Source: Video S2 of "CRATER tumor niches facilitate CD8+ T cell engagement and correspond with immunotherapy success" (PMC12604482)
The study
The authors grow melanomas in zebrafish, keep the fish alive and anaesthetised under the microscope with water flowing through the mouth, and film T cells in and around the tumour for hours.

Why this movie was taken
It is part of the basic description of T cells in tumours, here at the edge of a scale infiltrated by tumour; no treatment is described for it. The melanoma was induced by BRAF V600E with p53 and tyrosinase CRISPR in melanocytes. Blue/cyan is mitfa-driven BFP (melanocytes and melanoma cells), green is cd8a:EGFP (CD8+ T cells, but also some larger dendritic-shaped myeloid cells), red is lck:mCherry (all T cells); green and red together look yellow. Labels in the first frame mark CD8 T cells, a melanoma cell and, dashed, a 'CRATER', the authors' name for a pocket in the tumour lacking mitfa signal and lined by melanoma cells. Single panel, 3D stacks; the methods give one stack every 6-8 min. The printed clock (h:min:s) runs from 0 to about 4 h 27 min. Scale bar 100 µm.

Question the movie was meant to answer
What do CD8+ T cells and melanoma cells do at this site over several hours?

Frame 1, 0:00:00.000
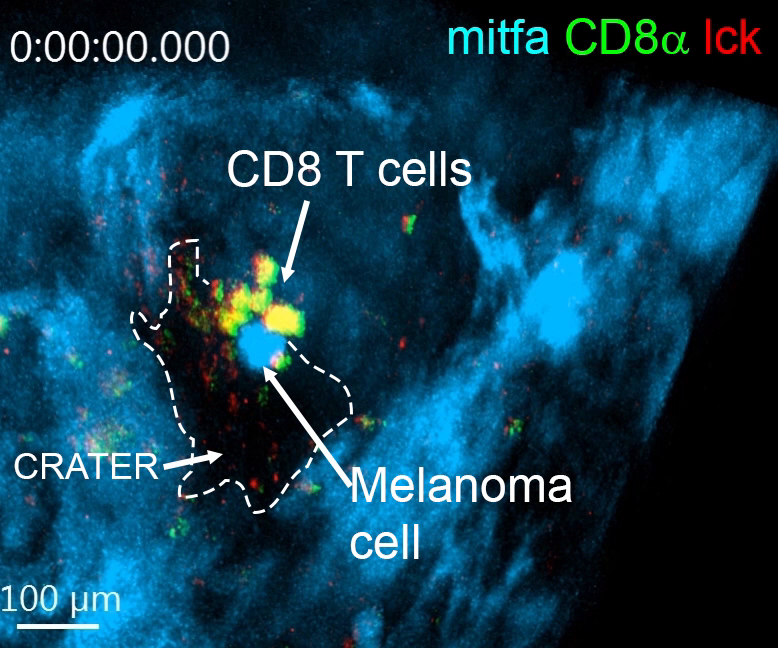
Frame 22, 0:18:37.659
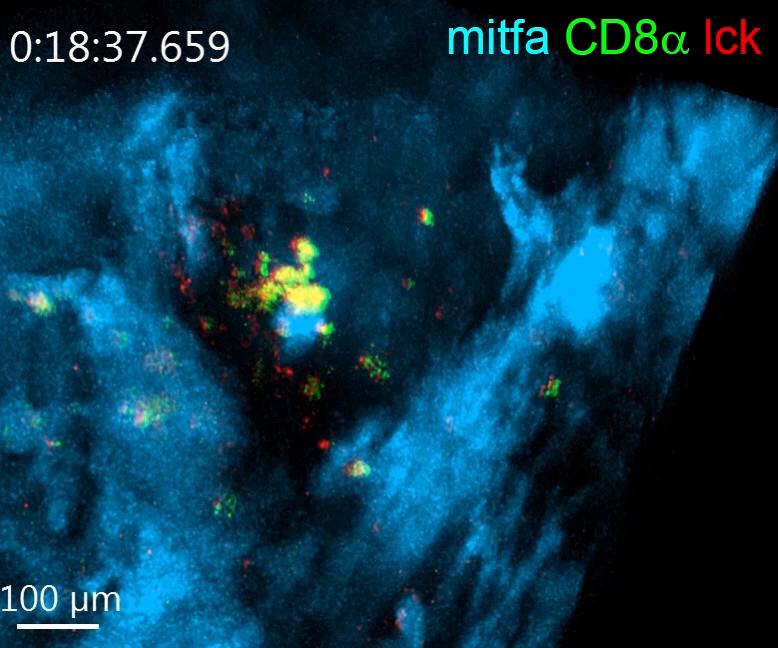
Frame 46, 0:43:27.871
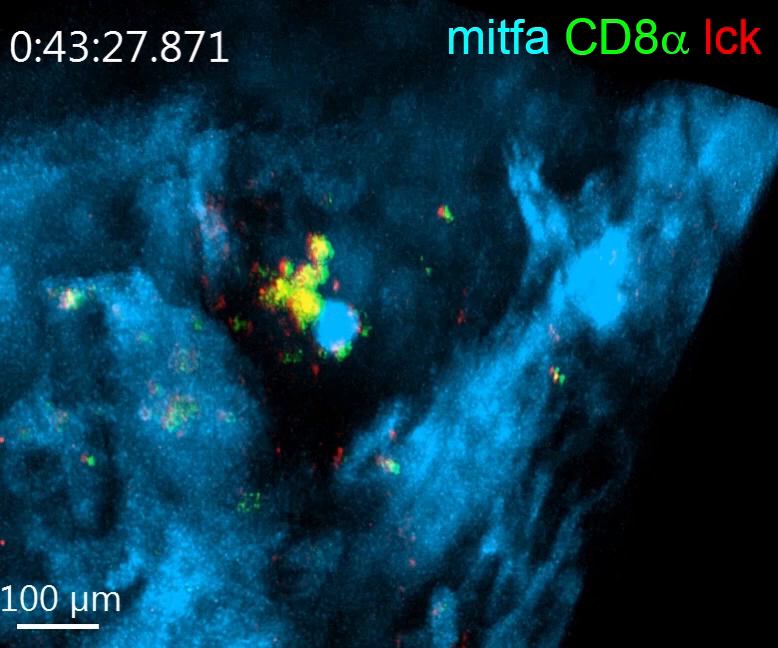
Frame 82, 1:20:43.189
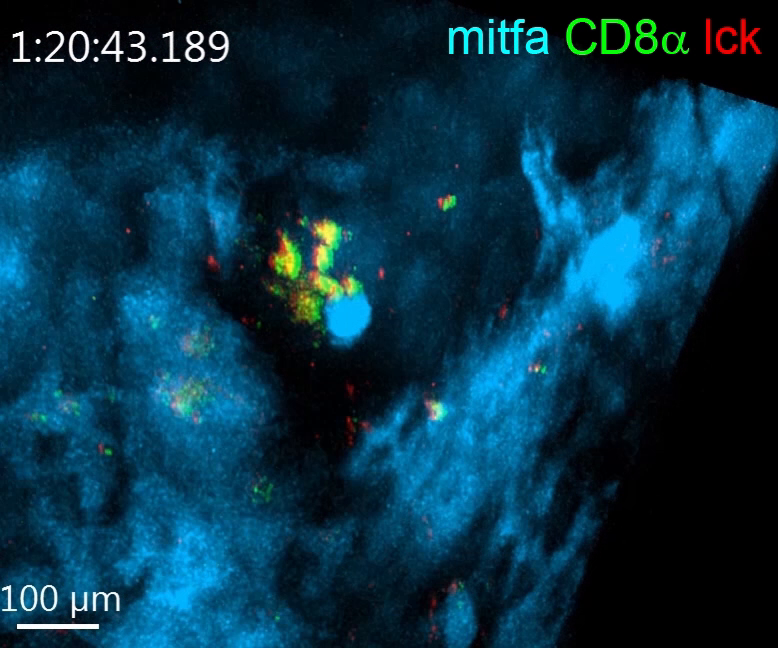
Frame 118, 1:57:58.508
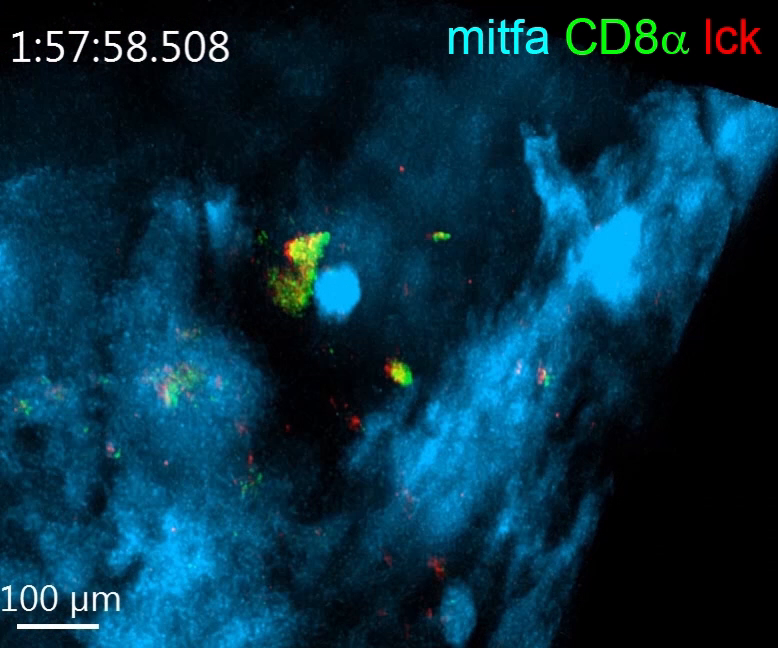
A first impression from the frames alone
The melanoma cell itself shifts about 50 µm out from under its T-cell cluster. Seen: between about 0:06 and 0:43 the target moves toward the lone T cell on the side away from the cluster. That gap closes by very roughly 50 µm by eye (about 1-1.5 µm/min). Over the same period the lone T cell keeps a nearly constant offset from the bright tumour mass, the width of the crater hardly changes, and the main cluster shifts much less. The earlier notes read this period as the T cells rearranging around the target. Inference: part of it is probably the target moving while small T cells stay attached. It could be crawling or rolling, being pushed or pulled by T cells, or floating loosely in the pocket. If it is loosely attached, its later disappearance could also be displacement instead of death or tissue-wide sinking.

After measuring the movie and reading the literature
Tumour cell shifts slightly, mostly carried by drift
In one movie, one round melanoma cell slides a little away from the T cells crowding it, but about two-thirds of its apparent travel is the tissue drifting, and the sideways remainder, about half a cell width, is gone again about an hour and a half later.

Untested first: without the raw stacks I could not register in 3D or learn the target's depth, and I did not test whether target steps follow T-cell contacts. Everything below is one cell in one movie, in projection.

Did the melanoma cell move out from under its T cells? The film holds 40 real stacks, 6.2 min apart, and is frozen after about 4:02. The first reader's gap is right: between 0:06 and 0:43 the distance to the upper-right lone T cell falls from 192 to 157 px, 44 µm by the movie's bar, while that T cell nearly keeps its offset from the bright mass.

Most of the target's travel is not its own. In 56 min it moves 107 µm rightwards while mass, spike, dim tissue and T-cell cluster move 65-78 µm. The tissue also deforms. Predicted from 70 patches, the target should have moved 54 µm from 0:12 to 0:56; it moved 84. The 29 µm excess exceeds the leave-one-out error (median 6, maximum 17).

The sideways excess reverses against 6 of 6 landmarks by 2:23, and drift fits 88% of it over most of the film, with step correlation 0.63. A loosely held cell in a moving preparation, or a cell at another depth, would do this. Four measurements go against that reading: the neighbouring cluster moves with the tissue, the step correlation after the first hour is 0.15, vertical steps correlate poorly, and a late vertical residual of -37 to -52 µm stays unexplained. Pushing by T cells remains possible.

Scale matters. Figure 1F's 40 µm bar makes this cell about 19 µm wide; the movie's bar makes it 53 µm. The figure's value is more usual for one cell (established knowledge), and would put the own shift at about 10-15 µm.

Whether the later disappearance is displacement is undecided. The cell stays with the tissue in x, and loses its lower part at constant width, as clipping by the imaged volume would give; but its upper edge does not descend with the tissue.

The paper reports engagement and shows two snapshots, not displacement. Its Video S4 shows a melanoma cell or fragment moving about 34 µm with T cells attached, the only other movie measured. I score this low: a caution on drift, scale bars and projection, with little new biology shown.

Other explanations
1. Pure projection effect (depth-dependent parallax, tilt, motion during a stack), about 25%. For: smeared stack 3, structures lost from view as the volume drifts, residual tied to early drift. Against: the adjacent T-cell cluster does not show the same excess; depths unknown.
2. Push or pull by T cells, about 15%. For: a small T cell stays on the target's far edge and a large one slides round it; the cluster lags the target. Against: the x shift reverses. No contact-step test was run, so this is open.
3. Active crawling or rolling, about 10%. For: residual above error; outline notched and angular in frames 60-72. Against: solidity 0.91-0.97 in stacks 2-32, x reversal. No membrane or actin reporter.
4. Only the T cells rearranged: disfavoured, since the target moves 29 µm relative to non-T-cell tissue. But a second, patchy T cell did most of its own approach: its gap to the target fell from 131 to 21 px by 0:43 while it moved about 96 px relative to the mass.
Later disappearance: undecided. Width stays 50-52 px and the top edge at y=279-285 from 2:54 to 3:19 while the bottom rises from 327 to 312, which resembles clipping at the edge of the imaged volume. Against that: both banks move down by about 9-22 µm over this time, so a cell simply riding with the tissue should have had a descending top edge. Displacement, death or shrinkage are not excluded.

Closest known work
Nearest, opened: PMC12604482, the source paper. Video S4: a CD8+ cluster transfers an mCherry+ melanoma fragment to a larger cell. Same: melanoma material moves with T cells attached in a scale-edge crater. Differs: treated tumour, handover to another cell, no return seen. What is left as new is only a smaller, reversing, unexplained x shift of one cell in an untreated tumour.
PMC8410835 (opened by keyword passages): several CTLs on one melanoma target, additive cytotoxicity. Its Methods correct field drift with StackReg and Correct 3D Drift; no target displacement reported in the passages returned.
PMC8383813 (opened by keyword search; no passage matched drag, displac, pull, motility, detach, migrat): CAR T imaging in zebrafish; relevant only as a system.
PMC7681101 (search result only, not opened): several CTLs attacking one tumour cell in liver.
Six searches, titles and abstracts only, found no paper measuring displacement of a CTL target relative to tissue.

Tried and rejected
Bright mass as sole reference: rejected, because the field deforms and against it the target later runs back past its start. First tracking without masking target and labels was replaced by masked correlation. Lobe and left-upper patches failed on the first step because of labels; the lobe is used from stack 2. Stack 17 is distorted and was left out of the regressions. The idea that yellow T cells hide part of the target and bias its centroid: overlaps appear white, so blue seems to add and not be occluded, but the stack 0-4 area still varies, 1036-1330 px. My earlier reading that the disappearance is simply volume clipping was narrowed: the top edge does not descend with the tissue.

